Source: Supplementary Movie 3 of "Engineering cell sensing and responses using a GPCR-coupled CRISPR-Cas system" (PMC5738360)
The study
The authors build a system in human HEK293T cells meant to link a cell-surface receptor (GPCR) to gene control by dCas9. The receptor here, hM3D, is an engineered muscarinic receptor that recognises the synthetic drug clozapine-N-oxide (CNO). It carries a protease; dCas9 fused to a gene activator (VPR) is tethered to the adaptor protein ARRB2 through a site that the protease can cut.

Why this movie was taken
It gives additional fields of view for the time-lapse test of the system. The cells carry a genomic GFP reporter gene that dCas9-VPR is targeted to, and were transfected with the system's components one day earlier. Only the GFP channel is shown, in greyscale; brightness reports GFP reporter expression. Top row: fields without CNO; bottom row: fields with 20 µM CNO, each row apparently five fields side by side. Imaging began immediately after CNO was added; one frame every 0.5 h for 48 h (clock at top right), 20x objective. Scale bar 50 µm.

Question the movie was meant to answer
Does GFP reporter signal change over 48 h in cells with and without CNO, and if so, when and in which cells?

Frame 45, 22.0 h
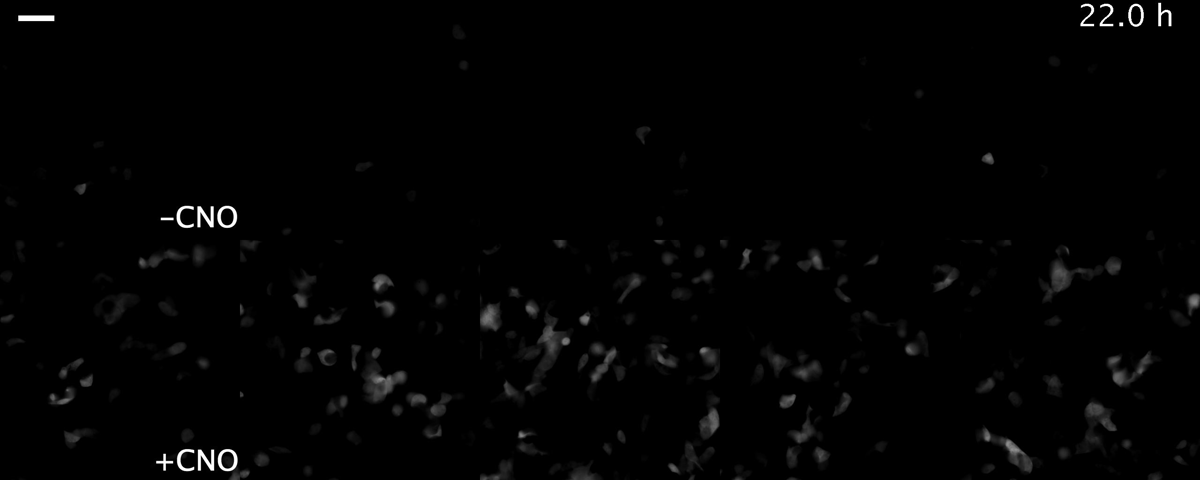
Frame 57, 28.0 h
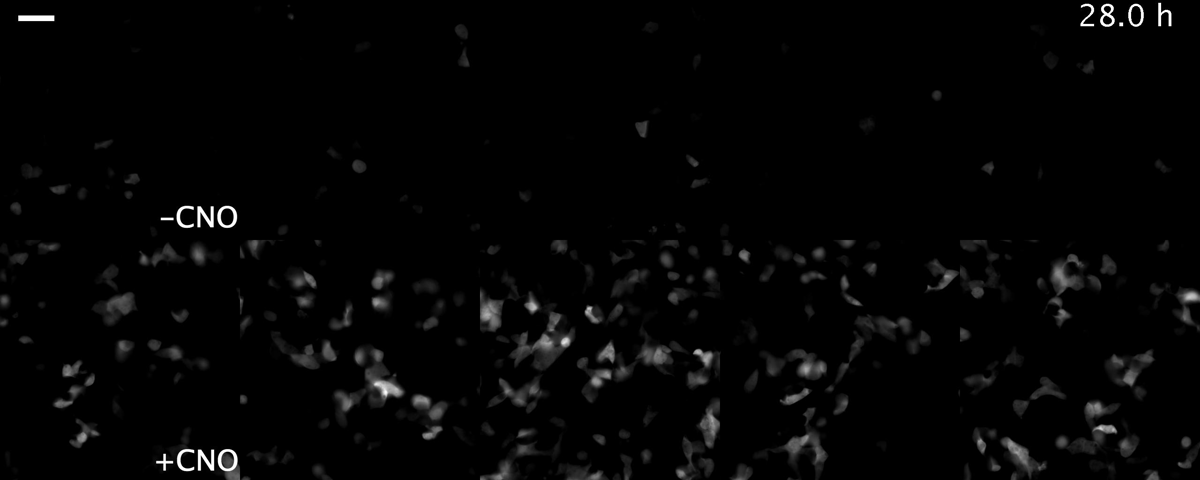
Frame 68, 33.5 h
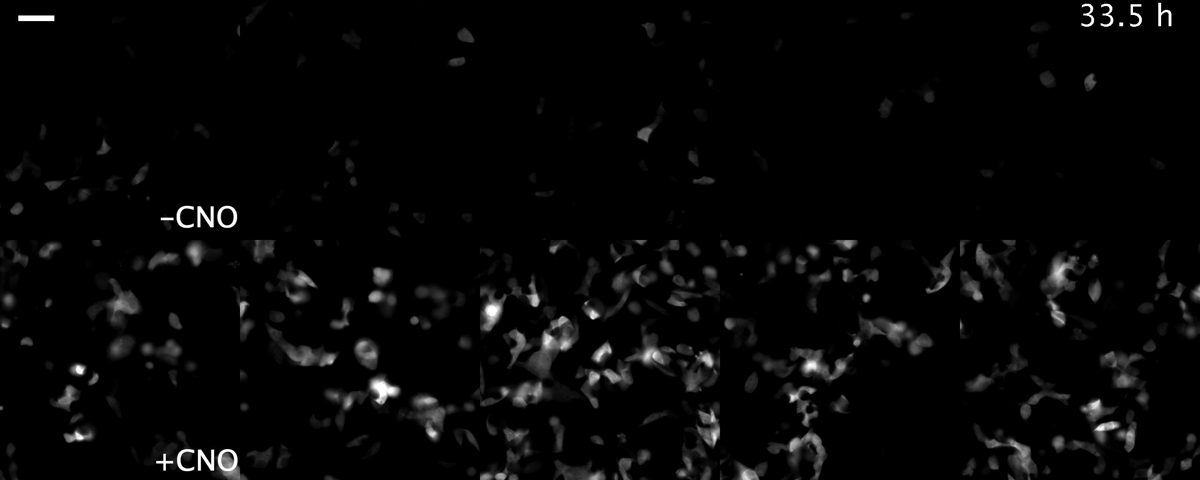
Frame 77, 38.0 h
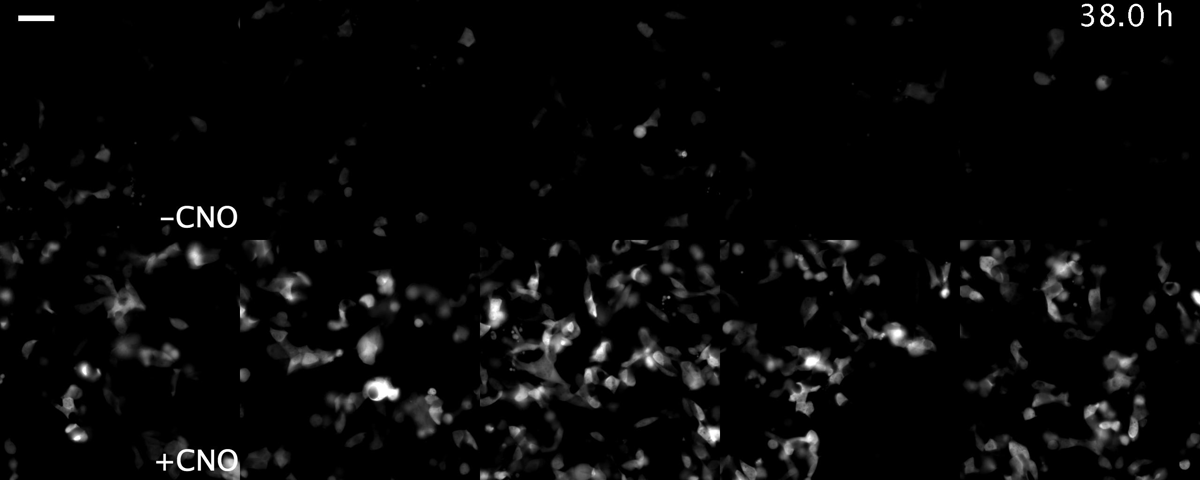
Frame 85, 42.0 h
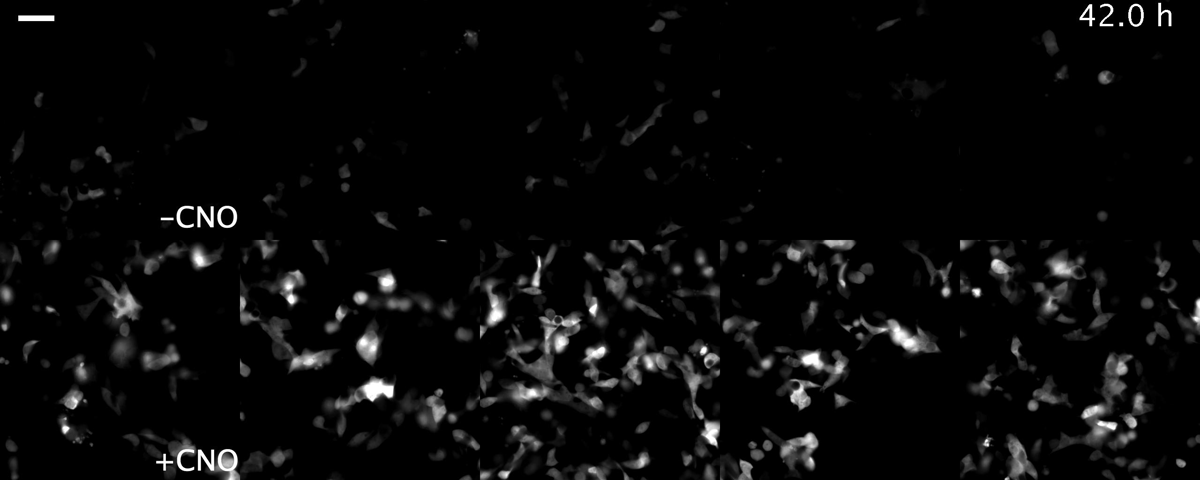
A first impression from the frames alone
A broad responder appears to wrap around, and perhaps take in, a compact bright neighbour. Seen: from about 26 to 28.5 h a small, round, bright body sits at the edge of a broad, dimmer cell. From about 30 to 33.5 h the upper part of the broad cell or its group becomes a rounded, ring-like shape beside and around that body. At 37 to 39.5 h a bright core inside a dimmer rim lies in about the same place. Known: epithelial-type cells, including HEK293 variants, can form cell-in-cell structures by entosis, and neighbours can also engulf dying cells. Inference: this may be a cell-in-cell event, moving reporter and components from one transfected cell into another. The notes recorded only a compact cell of uncertain health. Overlap in depth could look the same.

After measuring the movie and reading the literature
The "swallowed" bright cell never moved
The bright cell that seemed to be swallowed stayed where it was, and the "bright core in a dim rim" seen later is a second cell about 28 µm away, so this most likely shows cells overlapping in a crowded clump, although the flat images cannot prove the depth.

What cannot be tested comes first. There is one focal plane, with no membrane dye, so whether one cell is inside another cannot be settled. What can be tested is whether the bright cell moved into its neighbour, and it did not.

The first reader joined three pictures: a compact bright cell beside a broad one, a ring-like shape, and a bright core in a dim rim. Each picture is present at this single site. The compact cell is already there at 20 h. Its peak links through 57 of 57 frames and stays within about 5 pixels until 39.5 h. The core is a second peak that appears at 34 h, some 28 µm away, and brightens where it stands. Both peaks are present in 14 of 14 frames from 34 to 40.5 h, with a dark gap between them in the last 12.

The core then seems to lengthen and leave as a spread cell by 45 h. That is by eye: the automatic link fails from 42.5 h, when the cell changes shape. The first reader named an intact exit of the compact cell as refuting; here it is the second cell that leaves, and the compact one was never inside.

I think the core lies over, under or beside its dim rim in a crowded clump (about 70%). Blurred bright mCherry at the site, the 0.40 NA widefield optics and rounded bodies on clusters in Movie 1 fit this, but depth was not measured. Against me, the core does look enclosed at 37-39.5 h, with a dim halo over up to 78% of directions. A short cell-in-cell event with release therefore keeps about 14%.

A round mCherry-rich body also sits in the GFP hole and might be a dying cell being wrapped. Across the five +CNO fields such rings are not enriched around mCherry bodies: 2.9% of 1198 detections against 3.8% nearby. That test is only partly sensitive. mCherry at the compact site falls while it rises at the core, but a saturated mass moves in there, so transfer is not shown.

The paper's figures give only 0, 24 and 48 h for this experiment, the other main figures are unrelated, and the passages searched do not mention it. Engulfment of dead peers by an embryonic kidney line among others (PMC6695441) and release of entotic cells are published. Nothing new is established, and the proposed uptake should not be carried forward.

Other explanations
A. Brief cell-in-cell of the second (core) cell followed by release (~14%). For: envelope for ~4 h, halo up to 78%, then apparent exit; release of live inner cells is known in other lines. Against: rim never complete in 18 of 18 frames by a test without a positive control; no entry seen, the core brightens in place; identity through the exit is by eye.
B. Wrapping of a different, mCherry-rich, GFP-poor body at ~(569,331) (~12%, can coexist with others). For: mCherry there rises from 50 (29.5 h) to 208 (37.5 h), while GFP is 36-60 from 31.5 to 35.5 h; similar brief pairing in Movie 1 at 34 h. Against: GFP ring covers >=75% of directions in only 4 of 30 frames (61, 70-72) and GFP then fills the spot (147 at 38.5 h); such rings are not enriched around mCherry bodies: 2.9% of 1198 detections vs 3.8% of 10621 nearby positions at the 67% threshold, 1.6% vs 2.4% at 75%. Detections repeat over frames, so they are not independent bodies, and the test sees known sites only in some frames.
C. Uptake of the original compact cell, as proposed (~2%). Against: points 1-3.
D. Display or splice artefact (~2%): no support.

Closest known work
Nearest: PMC6695441 (opened). 21 normal-tissue lines engulf heat-killed cells of their own line; the group of two mesangial lines and one transfected embryonic kidney line gave 1.7-4.3%. Same: similar cell type, red body in green cell. Differs: killed cells added, nuclear criteria and z-stack; enclosure is not shown here. What is left as new: nothing established.
PMC9102690 (opened): entosis review; 12-18% of inner cells released in MCF7/MCF10A as it cites. Same: a core leaving a rim. Differs: proven internalisation, other lines.
PMC5505699 (opened): entosis in adherent human epithelial cells linked to mitosis; my search for HEK293 or 293T matched nothing there.
PMC7822940 (opened): live imaging of inner-cell death; HEK293T appears in the passages only in culture and virus packaging.
PMC6796833 (opened): NIH3T3 cells engulf dying peers.
No paper showing entosis in HEK293T turned up in my searches, which is not proof of absence.

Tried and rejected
Tracking the compact body into the ring: it does not enter. Tracking the core automatically through its exit: failed in 12 of 29 frames, so exit is by eye. Rim completeness: partial, 44-78% halo, no positive control. First ring test: 0.64% at mCherry bodies vs 0.65% random and 1.05% local; it missed the mCherry control site at its threshold. Softer ring test: still no enrichment. Dark-centred GFP ring at (557,320), 41.5-44 h: real, next to saturated mCherry; vacuole or wrapped body unresolved. GFP/mCherry registration: zero shift best for this field but correlation only 0.21, and field 1 preferred a 4 px shift.

